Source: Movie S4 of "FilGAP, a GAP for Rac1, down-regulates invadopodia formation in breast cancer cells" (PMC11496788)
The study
The authors ask whether FilGAP, a GTPase-activating protein for Rac1, has a role in invadopodia, the actin-rich protrusions with which tumour cells degrade extracellular matrix. They deplete or overexpress FilGAP, its mutants or Rac1 and film the cells after epidermal growth factor (EGF).

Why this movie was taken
It is the GFP control for the overexpression series. Rat mammary adenocarcinoma MTLn3 cells were co-transfected with mCherry-cortactin and GFP alone, seeded on gelatin, serum-starved and given 50 ng/ml EGF; imaging began immediately afterwards. Single greyscale panel, taken to be mCherry-cortactin (the related figure shows this channel; the movie has no channel label). Cortactin is a core invadopodium component, and the authors use cortactin dots to score invadopodia. 100× objective, 37°C, one frame every 2 min for 1 h (31 frames); the printed clock, 00:00 to 01:00, reads as hours:minutes. Scale bar 10 µm.

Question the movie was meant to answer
Does the cortactin pattern of a control cell change during the hour after EGF, and if so when and where?

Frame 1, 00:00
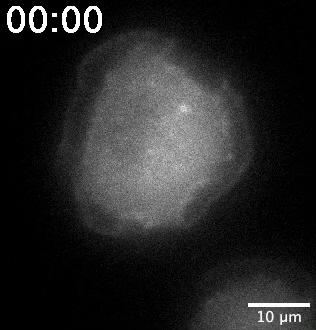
This MTLn3 carcinoma cell carries mCherry-cortactin, an actin-binding protein that promotes Arp2/3-driven branching and stabilises the branches. Cortactin serves two structures: the sheet-like lamellipodium at the cell edge, and invadopodia, compact actin cores on the underside that deliver proteases to the matrix, here gelatin. In earlier work, EGF triggers invadopodium precursor cores in carcinoma cells, cortactin included, within seconds (PMC5099927), and it also drives lamellipodia. Rac1 promotes lamellipodia, but a Trio-Rac1-PAK1 pathway takes invadopodia apart (PMC5388532), so a Rac1 GAP such as FilGAP could tip the balance. With GFP alone, this cell sets the baseline response to EGF.

At the start, the cell looks compact, as a starved cell would. Most cortactin is diffuse and strongest over the cell body, where the cell is probably thickest, so brightness there need not mean recruitment. A thin, dim skirt of lamella surrounds the body, with only a faint cortactin rim along part of its edge. One distinct punctum stands out within the body; it could be a pre-existing invadopodium, but a vesicle or aggregate is possible, since neither F-actin nor gelatin degradation is shown. The ventral surface is somewhat out of focus here, so the weak rim and the lack of clear marginal dots may understate what the cell already has.

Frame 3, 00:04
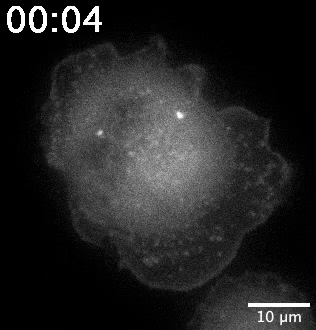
The cell has answered EGF with rapid lamellipodial spreading, the response expected if EGF receptor signalling is activating Rac1 and Arp2/3-driven actin branching. By 2 min broad sheets are advancing on the right and lower sides; by 4 min the lower edge has moved about 9 µm, mostly in the second interval, and the cell covers roughly 30% more area. Cortactin lines these fronts in a thin rim, consistent with branched actin pushing the membrane. The upper edge breaks into smaller lobes, perhaps ruffles. The dimmer body fits cytoplasm thinning as the cell spreads, though focus also shifts.

Small cortactin dots appear from 2 min and by 4 min are scattered all round the lamella, most densely in the new lower and right sheets and mostly behind the edge. They could be invadopodium precursors, but cortactin-coated endosomes or short-lived actin patches are equally possible until their lifetimes are known. Some may predate EGF: another control cell of this study shows many such dots in its first frame, and this cell's first frame was soft. The original punctum persists, and a second bright one appears in the body; sharper focus may contribute to both, so neither yet demonstrates new assembly.

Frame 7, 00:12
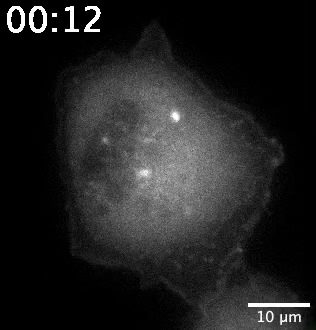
The cell moves from broad spreading into local edge remodelling, while its most convincing cortactin assembly so far occurs beneath the cell body. The lower sheet reaches the neighbouring cell by 6 min and still meets or overlaps it at 10–12. By 12 min the left margin has drawn in about 3 µm and straightened, the lower-right margin has pulled inward, and a pointed protrusion has grown at the top. This fits EGF-driven lamellipodial pushing that is subsiding unevenly while contractility and adhesion shape the margin, though myosin and Rac1 activity are not shown.

More than half of the lamellar dots seen at 4 min are gone by 8 min, most completely on the left and upper sides. A cluster near the right edge at 10 min has largely vanished by 12, so these look like short-lived actin patches, endosomes or failed precursors.

In contrast, a new central punctum appears at 8 min and brightens through 12 min, shifting only about 1.5 µm. That makes it a candidate invadopodium precursor. The upper punctum persists, while the left one is dimmer at 12 min, through disassembly or focus change.

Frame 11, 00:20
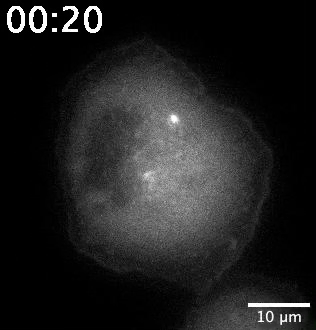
The cell settles into a rounder, smaller outline as its early EGF-driven protrusions subside: about a tenth of its spread area is lost between 10 and 16 min, after which the area holds. The top spike withdraws by nearly 3 µm, mostly by 14 min, and is a low, blunt point by 20. The small ruffle on the right has gone, and the extension toward the neighbour has pulled back. A sharp cortactin streak marks the lower-right margin at 14 min only, probably a brief ruffle or folded edge. A thin cortactin rim still follows much of the edge, so some branched actin probably remains at the membrane, but no new broad sheet forms.

Beneath the body, the central candidate precursor holds its cortactin near peak level through 18 min. It spreads out rather than tightening into a compact core, though: it broadens from 14 min, a fainter spot appears beside it by 16–18 min, and it is dimmer, but still present, at 20 min. This fits partial actin disassembly, although a vesicle cluster changing height could look similar. The upper punctum stays compact and bright, arguing against general defocus or bleaching. The left one is almost lost by 14 min. The control cell thus shows no net gain in cortactin puncta here.

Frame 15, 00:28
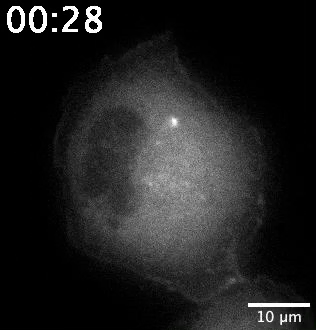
The cell renews small, local protrusions, mainly toward its neighbour, without building a lasting new invadopodium core. Its lower-right margin pushes out from 22 min, pauses or draws back slightly at 24, then again meets or overlaps the neighbour by 26–28 min. Cortactin concentrates there, probably on branched actin at a ruffle or renewed contact, though overlapping membranes could add signal. The top re-forms a point by 28 min while the right margin draws in, so edge activity is shifting rather than spreading broadly.

The central candidate is still compact at 22 min, loosens at 24 and is largely dispersed by 26, a lifetime of roughly 16 min. In fibroblasts, invadopodia marked by Tks5 lasted 16.7 min on average (PMC5388532), so its duration alone does not rule out an invadopodium. A dot near the upper margin is present only at 22 min. At 26 min a diffuse bright spot appears about 5 µm from the upper punctum, with a faint strand between them, and is gone by 28. That brevity suggests an actin burst or cortactin-coated endosome more than a stable invadopodium. The upper punctum shrinks at 24–26 min, then recovers, and remains the only persistent one.

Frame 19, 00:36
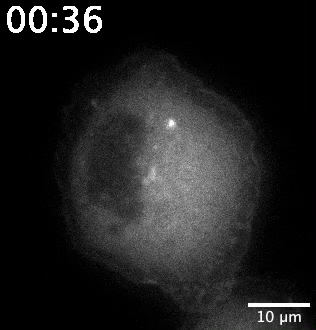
The cell keeps redistributing its edge activity, each burst lasting only minutes, with no general renewal of spreading. The right margin bulges from 30 to 34 min, and at 34 min cortactin lines it in short, sharp streaks, probably branched actin in a ruffle or folded edge. By 36 min the streaks have gone and the bulge has drawn back about 1.5 µm, while the concave stretch below it changes by less than about 1 µm. The ruffle has therefore collapsed without leaving an obvious lasting advance. Meanwhile the top point holds until 32 min and then withdraws by 2–2.5 µm into a blunt lobe. Cortactin at the neighbour fades, reappears weakly at 32 min and fades again, which favours transient ruffling over a maturing contact.

Beneath the body, a small irregular cortactin cluster brightens abruptly at 36 min beside the dark, cortactin-poor region, probably the nucleus. It lies within about 1 µm of where the central candidate dispersed, so it may be the same site or compartment becoming active again. A new precursor, endosomes or a focus change would all fit; persistence will decide. The upper punctum remains the only lasting one, too long-lived for a typical actin burst. It has crept inward by about 3 µm since the start, though, so it is unproven as a matrix-anchored invadopodium.

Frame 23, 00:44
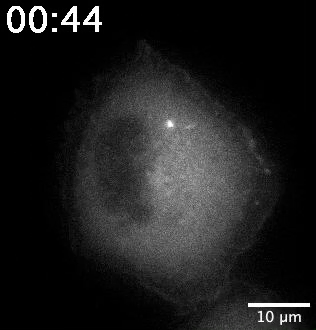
The cell replaces one local protrusion with another, and its latest candidate invadopodium precursor fails. By 38 min the lower-right margin has advanced about 2 µm, leaving cortactin streaks behind its edge. By 40 min that margin has drawn back 2–3 µm, roughly to where the streaks were, which would fit a ruffle folding inward or a lamella retracting to its base. A rim of cortactin marks the right side as the edge pulls in below it. By 44 min a dim sheet there reaches about 2 µm beyond its 36 min position, with small cortactin spots along or just behind its edge. The top pushes out about 3 µm and sharpens again by 42 min, so protrusion is still local and not directed one way.

The cluster beside the nucleus rounds up at 38 min, loosens at 40 and disperses by 42–44. A life of only 6 min or so favours an actin burst or endosomes over a maturing core. The upper punctum persists. A faint streak about 3 µm from it, present only at 44 min, is too new to interpret.

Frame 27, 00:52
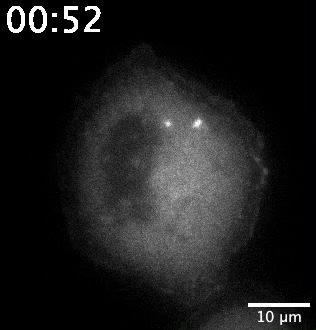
The cell assembles a second bright cortactin focus near the long-lived upper punctum, the strongest late candidate for an invadopodium precursor. The faint streak of 44 min is a small spot at 46 and is undetectable at 48. An irregular, bright focus then appears by 50 min and is the brighter of the pair at 52. Such rapid recruitment fits a burst of Arp2/3-driven branching. However, the signal lies about 3 µm from the old punctum at 44 min and nearly 5 µm away at 52, so it may be a moving endosome cluster or separate assembly events. The old punctum is dimmer by 52 min but still present.

Beside the nucleus, a mottled cortactin patch at 46–48 min fades by 50. It sits at the same place as the central candidate and the 36 min cluster, the third gathering there, which favours a perinuclear membrane compartment such as endosomes over three unrelated cores. A tiny dot at 50 is gone by 52. At the edge, the right-hand sheet retracts while the margin fills out toward the neighbour at 46–48 min, then withdraws. Cortactin streaks return to the right margin at 52, so ruffling continues.

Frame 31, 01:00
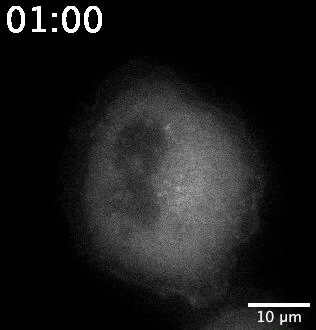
The cell loses its late candidate precursor and, by the end of the hour, shows no net gain in cortactin puncta. The newer focus shrinks sharply at 54 min, is faint at 56 and undetectable by 58, a bright life of only about 6 min. The older punctum also halves at 54, but partly recovers at 56 while its partner keeps fading. Both become smaller rather than blurred and the cell edge is still sharp then, so real cortactin loss is likely. An actin burst or endosome cluster now fits better than a maturing core. After 56 min the edge blurs too, so focus drift may explain part of the old punctum's decline to a faint remnant at 60.

Ruffling continues meanwhile: cortactin streaks persist on the right at 54, and the margin pushes toward the neighbour at 54–56. Small dots there at 58 are mostly gone by 60. The top broadens into a lobe and draws back about 3 µm, leaving the cell about a quarter smaller in outline than at its 4 min peak, near its starting area.

Overall, this control cell answers EGF with early spreading that is later lost, then shifting ruffles and transient puncta; invadopodial activity remains untested without actin or gelatin signals.

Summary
Cortactin stabilises Arp2/3-branched actin both at the protruding edge and in invadopodium cores, so its distribution shows where EGF signalling might be building either structure. At the start this control cell had diffuse cortactin, a faint rim and one punctum, in a slightly soft frame. By 2–4 min broad, cortactin-lined sheets were advancing, the lower edge by about 9 µm, and the cell covered roughly 30% more area, as expected of Rac1-driven spreading, though Rac1 was not measured. From about 10–12 min spreading gave way to uneven retraction, and by 60 min the outline was about a quarter smaller than at 4 min, near its starting area. Local ruffles and points formed and withdrew until the end, mainly at the top, the right margin and toward the neighbour.

Beneath the body, cortactin gathered in transient foci. One site beside the probable nucleus lit up three times: the central candidate precursor (8 to about 24 min), a cluster (36–40 min) and a mottled patch (46–48 min). A bright focus also appeared near the original punctum (50–56 min). Each dispersed. Only the original punctum lasted, brightening early and leaving a faint remnant at 60 min, when focus was also poorer.

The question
Yes, the cortactin pattern changes, first at the edge within 2–4 min, where a thin rim and scattered lamellar dots accompany spreading; more than half the dots are gone by 8 min. Beneath the body, new foci follow at 8–24, 36–40, 46–48 and 50–56 min, while edge streaks recur at 14, 34, 38–46 and 52–54 min. The frames at 0, 4, 12, 28, 44, 52 and 60 min show much of this sequence, with no sustained gain in puncta.

The movie answers when and where clearly for this one cell, but only partly for control cells generally. Focus changes, and a slow dimming that the neighbour shares, blur some gains and losses. Without an unstimulated recording, EGF's role rests on timing; the mock control cell of the same study already has many lamellar dots in its first frame. Without F-actin or gelatin signals the dots cannot be confirmed as invadopodia.

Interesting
1. One punctum is present at 0 min and outlasts every later focus, yet creeps about 4 µm inward over the hour. It may be a starvation-resistant invadopodium, or a vesicle or overexpression aggregate; the drift weighs mildly against a matrix-anchored core, unless the cell or stage moved. Its persistence is fairly certain, its identity is not. Tks5, F-actin and fluorescent-gelatin imaging, plus cortactin photobleaching, would distinguish these.

2. Cortactin gathers three times within about 1 µm of one site beside the nucleus. A perinuclear endosomal compartment may recruit branched actin repeatedly, or one ventral site may restart. Recurrence is fairly certain, cause is not. Endosome markers, Tks5 and z-stacks would tell. The dark, probably nuclear region also shifts: its border facing the cell's middle advances about 3 µm, mostly after 40 min, ending beside the old punctum. This may be nuclear recentring, with moderate confidence because focus alters its outline; a nuclear dye and myosin or dynein inhibition would test it.

3. Cortactin streaks return repeatedly to the right margin while most of the edge has fewer. This could be a locally excitable zone of Rac1 and Arp2/3 activity, or chance ruffling. Confidence is low with 2-min sampling. Faster imaging with a Rac1 biosensor, edge kymographs and Arp2/3 inhibition in many cells would tell.

